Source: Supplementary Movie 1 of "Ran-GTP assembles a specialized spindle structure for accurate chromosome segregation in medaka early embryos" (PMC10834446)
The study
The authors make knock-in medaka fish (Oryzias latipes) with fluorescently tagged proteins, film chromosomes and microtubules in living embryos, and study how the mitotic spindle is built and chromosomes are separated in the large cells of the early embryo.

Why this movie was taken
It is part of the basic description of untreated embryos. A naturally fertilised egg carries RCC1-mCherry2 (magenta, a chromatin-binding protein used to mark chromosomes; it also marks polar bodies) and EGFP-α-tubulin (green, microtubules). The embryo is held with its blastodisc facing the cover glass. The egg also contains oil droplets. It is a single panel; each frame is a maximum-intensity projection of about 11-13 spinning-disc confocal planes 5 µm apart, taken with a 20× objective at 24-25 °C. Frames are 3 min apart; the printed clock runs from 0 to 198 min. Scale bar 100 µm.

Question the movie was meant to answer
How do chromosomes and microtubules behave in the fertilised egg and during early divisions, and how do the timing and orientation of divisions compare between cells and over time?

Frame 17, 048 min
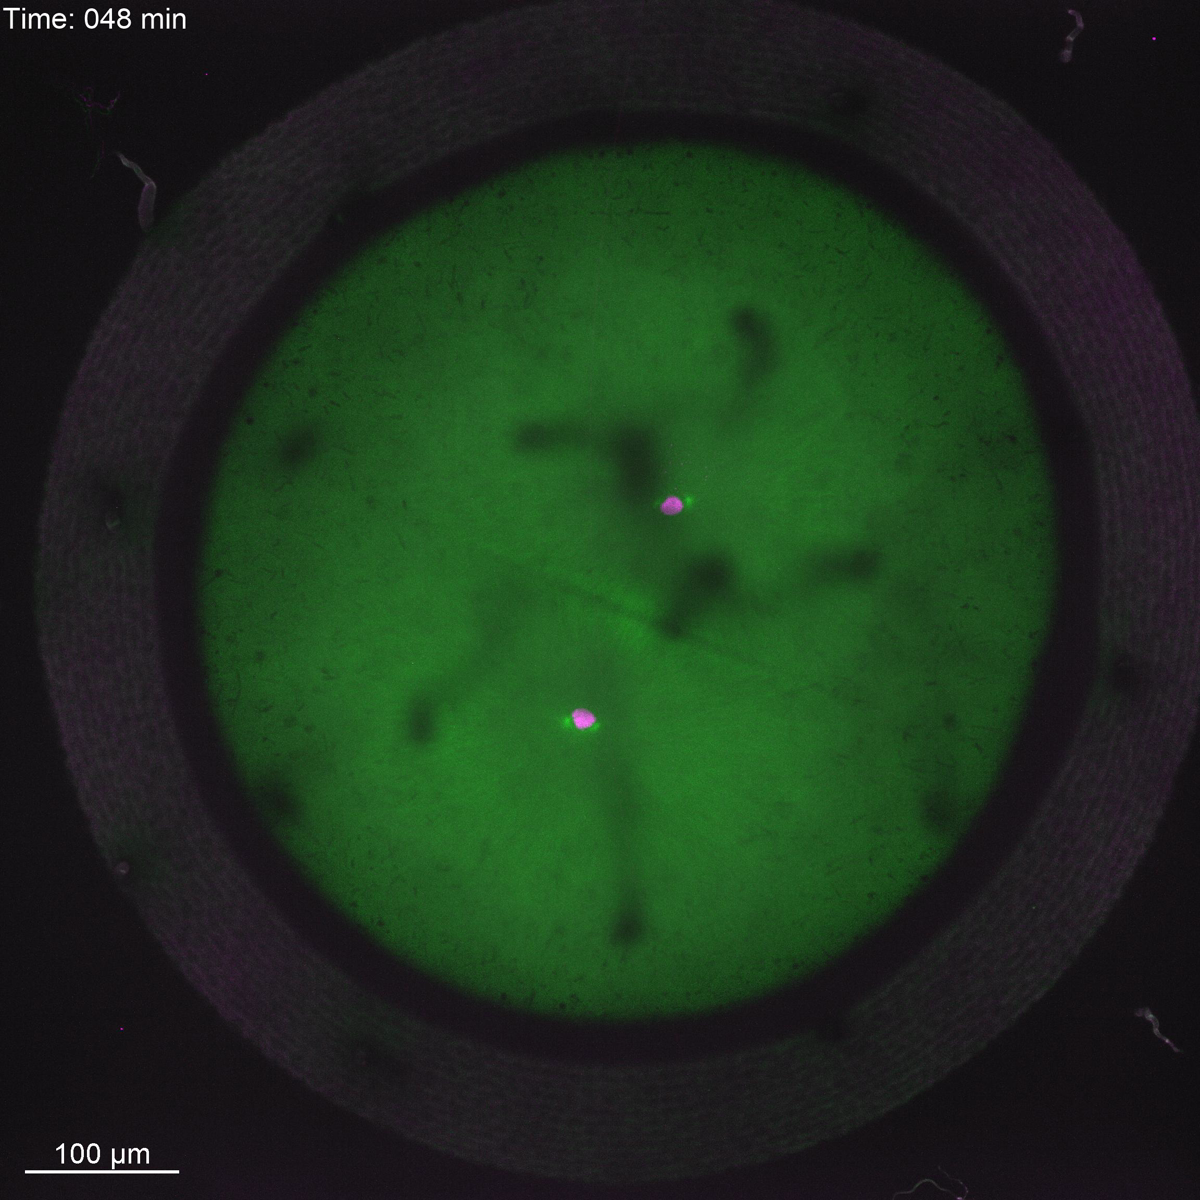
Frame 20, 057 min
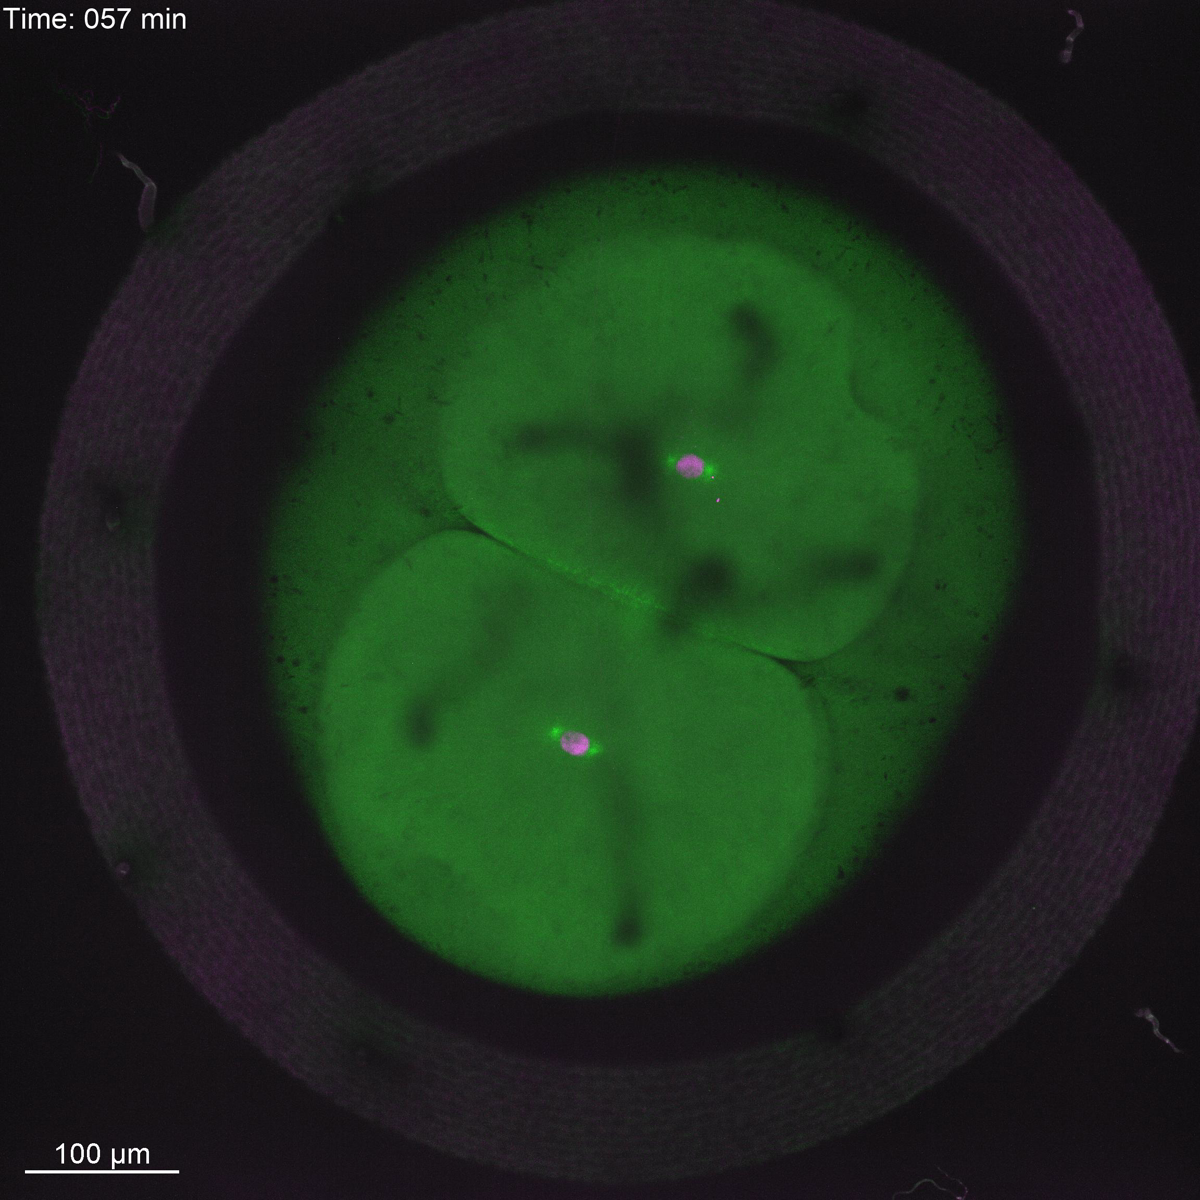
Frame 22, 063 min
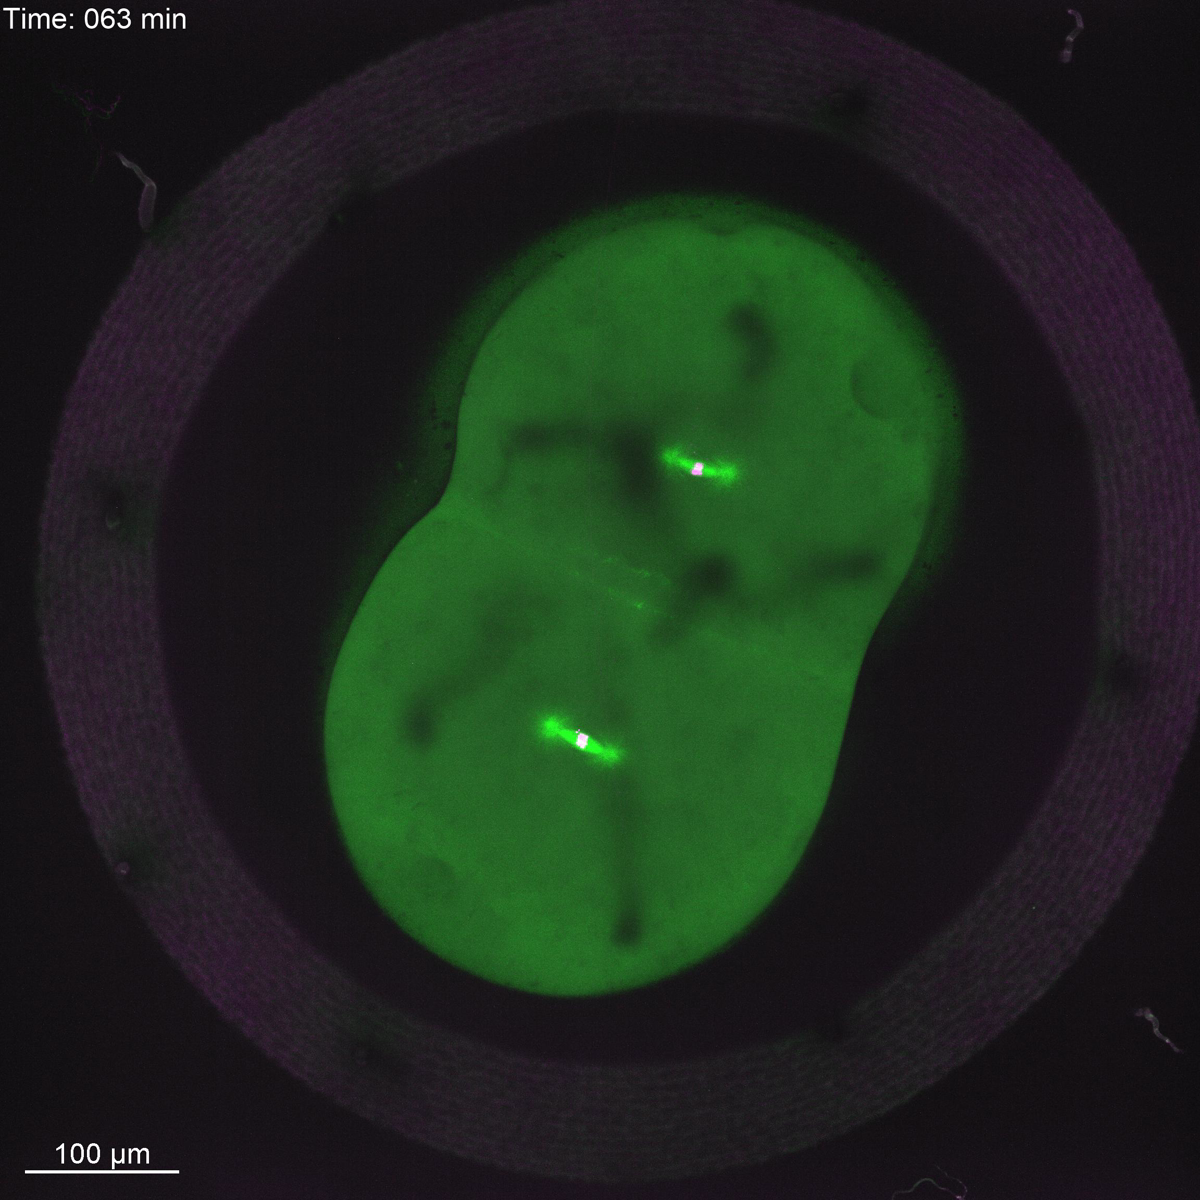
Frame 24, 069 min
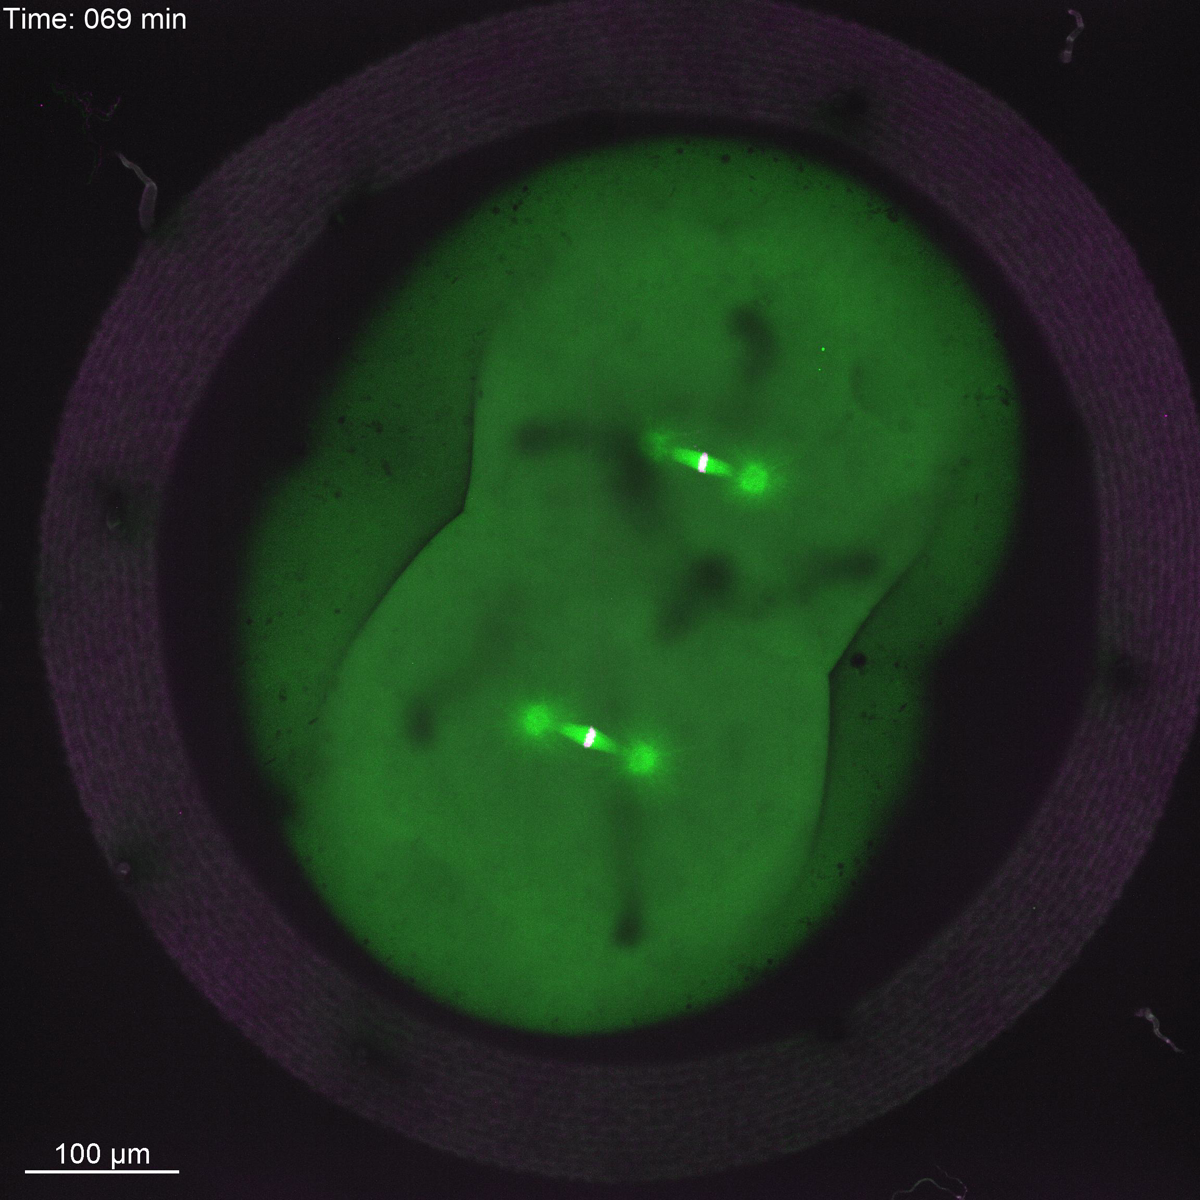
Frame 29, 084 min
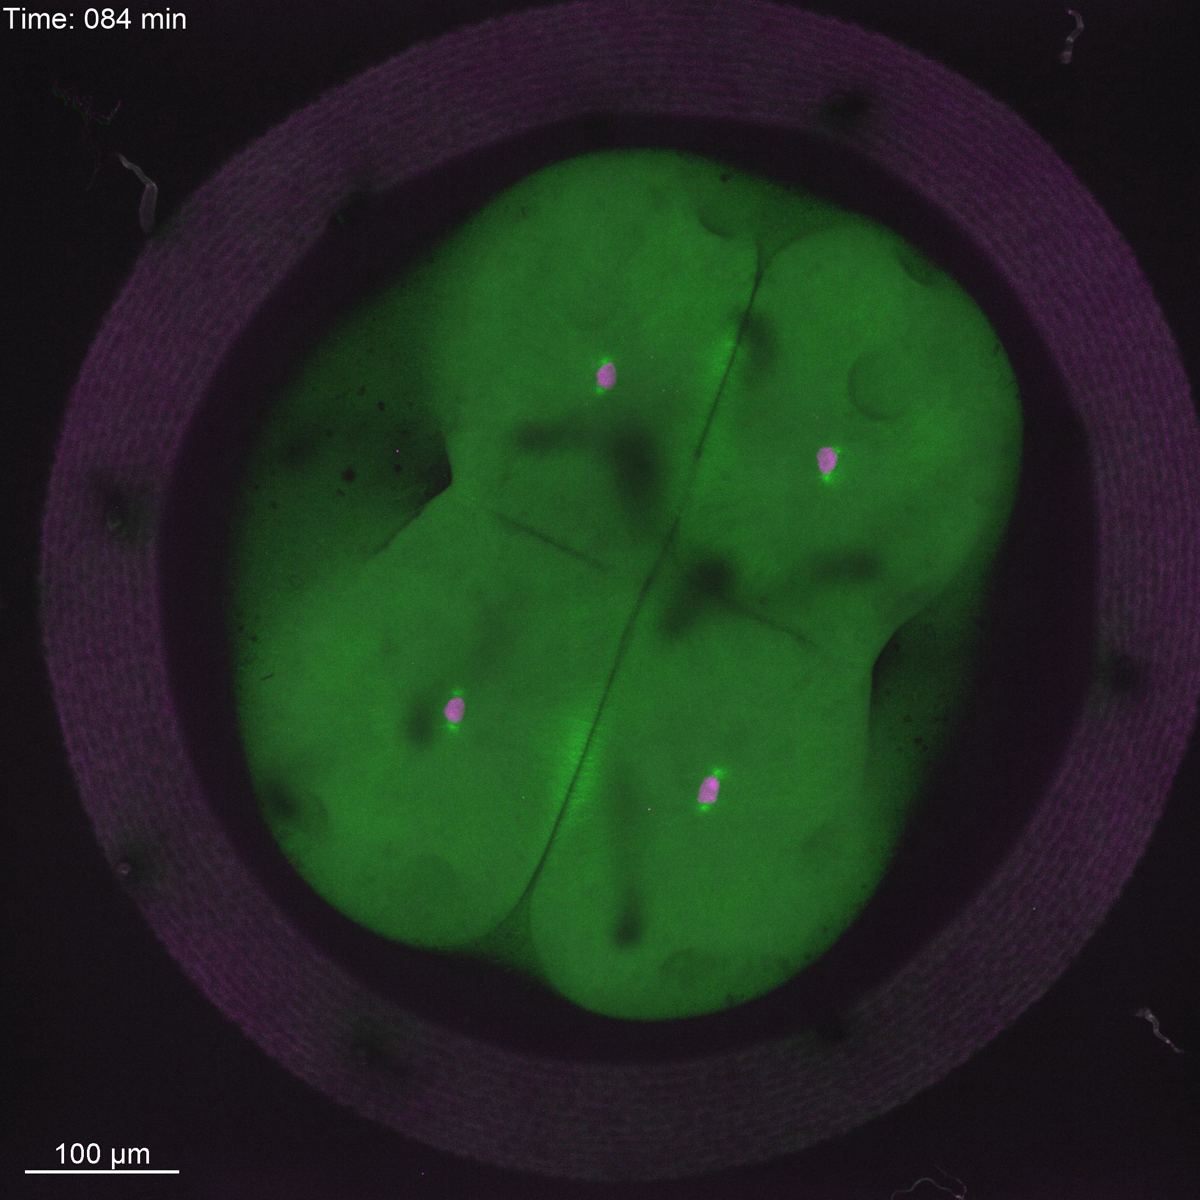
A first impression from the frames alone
Asters move beyond the tapered spindle ends before sisters separate. Seen: tubulin foci separate from about 48 to 67 µm in the first mitosis and from 40 to 70-79 µm in the second, while bright spindle fibres stay near 40-45 µm; the third and fourth repeat this. Only fainter tubulin joins the spindle tip to the aster. Inference: spindle ends may be focused independently of centrosomes, with astral forces pulling centrosomes outward while chromosomes remain aligned. It could be a staging step for long-range anaphase movement.

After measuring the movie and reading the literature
Centrosomes leave spindle ends before chromosomes part
In the first four divisions of a medaka embryo the two centrosomes move away from the tips of the spindle while the chromosomes are still lined up; this is real, but the source paper already plots it, names it and offers nearly the same explanation.

What could not be tested comes first. No movie here blocks dynein or NuMA or cuts the asters, so the cause of the movement is inference. The idea that it prepares the long anaphase journey is also untested.

What is seen is clear. In early medaka cleavage the spindle body around the chromosomes and the two asters do not stay together. In one embryo, over the last interval before sisters part, asters move apart in 15 of 15 cells across four mitoses, and the gap between asters and spindle tips grows in 14 of 15. In the first mitosis asters go from 47.9 to 68.0 um apart between 27 and 33 min, tips from 35.4 to 45.5, with one chromosome plate throughout; sisters are apart only at 36 min. The one contrary cell, in the third mitosis, has a dim aster and a probably misplaced tip. The first reader's numbers hold, but the spindle body does lengthen, and in the first mitosis the asters show no burst of speed: the gap opens as tip growth slows.

Outside this movie, one of four others could be measured and agrees: in Movie 3, after cold, asters part from 59.5 to 73.8 um while a short body keeps its length (n = 1). Movie 4 has too little central tubulin to find tips. In Movie 2, at a later stage, a smaller gap appears in 2 of 4 spindles, so the effect is not confined to the largest cells.

Two things support loose coupling: gamma-tubulin marks aster centres, so the outer foci are centrosomes, and the first spindle can lie off the line of its asters. Bridging tubulin remains, so this is a weak link and not a proven break. Outward pulling on asters is supported after anaphase in frog extract and zebrafish.

The source paper already has all of this. It draws poles and centrosomes apart (Figs. 3b, 4b), plots centrosome distance (Fig. 4d), plots about 72 against 45 um before sisters part (Fig. 5b), and shows mitoses 2 to 4 in kymographs (Supplementary Fig. 4). Its Supplementary Discussion has a section headed "Centrosome separation from spindle poles" that proposes altered dynein and NuMA linkage with length-dependent cytoplasmic pulling. A reviewer listed the same time points.

Verdict: a true observation, already reported, with a mechanism already proposed but not tested. Interest as a new finding is low.

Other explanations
1. Apparent gap, with thin fibres still running from tip to centrosome: FOR, dips stay above the nuclear-region level (136-160 against 90-95, lower cell at 69 min), and anti-tubulin staining shows faint fibres near the asters (Fig. 3i, Supplementary Fig. 3f). AGAINST, a distinct tip and a growing distance. About 30% that fibres physically continue.
2. Centrosomes actively detach at a set moment: AGAINST, mitosis 1 aster speed is even before anaphase and Fig. 4d has no pause. About 10%.
3. Outer foci not centrosomal: AGAINST, gamma-tubulin at aster centres (one spindle shown). Under 3%.
4. Anaphase missed by 3 min sampling: AGAINST, 1 min kymographs of mitoses 1 to 4 show asters parting before anaphase and Movie 3 at 15 s. Under 3%.
5. Tilt, focus or drift: FOR, some asters dim or out of plane, and the one contrary cell; AGAINST, CC rises in 15 of 15. Under 5%.

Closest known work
PMC10834446 (source, opened) is nearest: same movie, gap, plots and explanation. Left as new: only the untested "staging step" idea and per-cell counts in this embryo.
PMC7759381 (opened at passages): dynein and actomyosin move asters apart after anaphase in frog extract, with zebrafish re-analysis, and reviews length-dependent pulling. Same candidate force; differs in being post-anaphase and not about spindle tips.
PMC8047419 (opened at passages): NuMA review; the passages returned say nothing on a metaphase gap in embryos.
PMC4802056 (abstract only): CEP215-HSET links centrosomes to poles in vertebrate cells.
PMC5706958 (abstract only): NuMA brings dynein activity to minus ends.
The Drosophila S2 and human RPE1 detachment papers cited by the source were not opened.

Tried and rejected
Went against the reading or failed: mitosis 3 cell 4 gap falls 31.6 to 25.2 um; mitosis 2 upper cell gap 18.5 to 14.7 from 63 to 66 min, with an unreliable first minimum; mitosis 3 cell 3 at 102 min PP 26.9, a minimum between parting sisters, discarded; automatic PP of 4 to 9 um before a spindle body exists, discarded; fifth and sixth mitoses not interpreted (mixed and vertical axes).
Movie 4: 10 profiles at frames 39-40, several one-sided or with no central tubulin, so no tip could be defined. Movie 2: of 4 spindles, 2 show side peaks beyond dips (roughly 4-5 um each side, read from the plot), 1 one-sided, 1 none. My earlier statement that the gap belongs only to large early cells is withdrawn.
Movie 3 body length depends on a half-maximum threshold; its visible outline is longer.

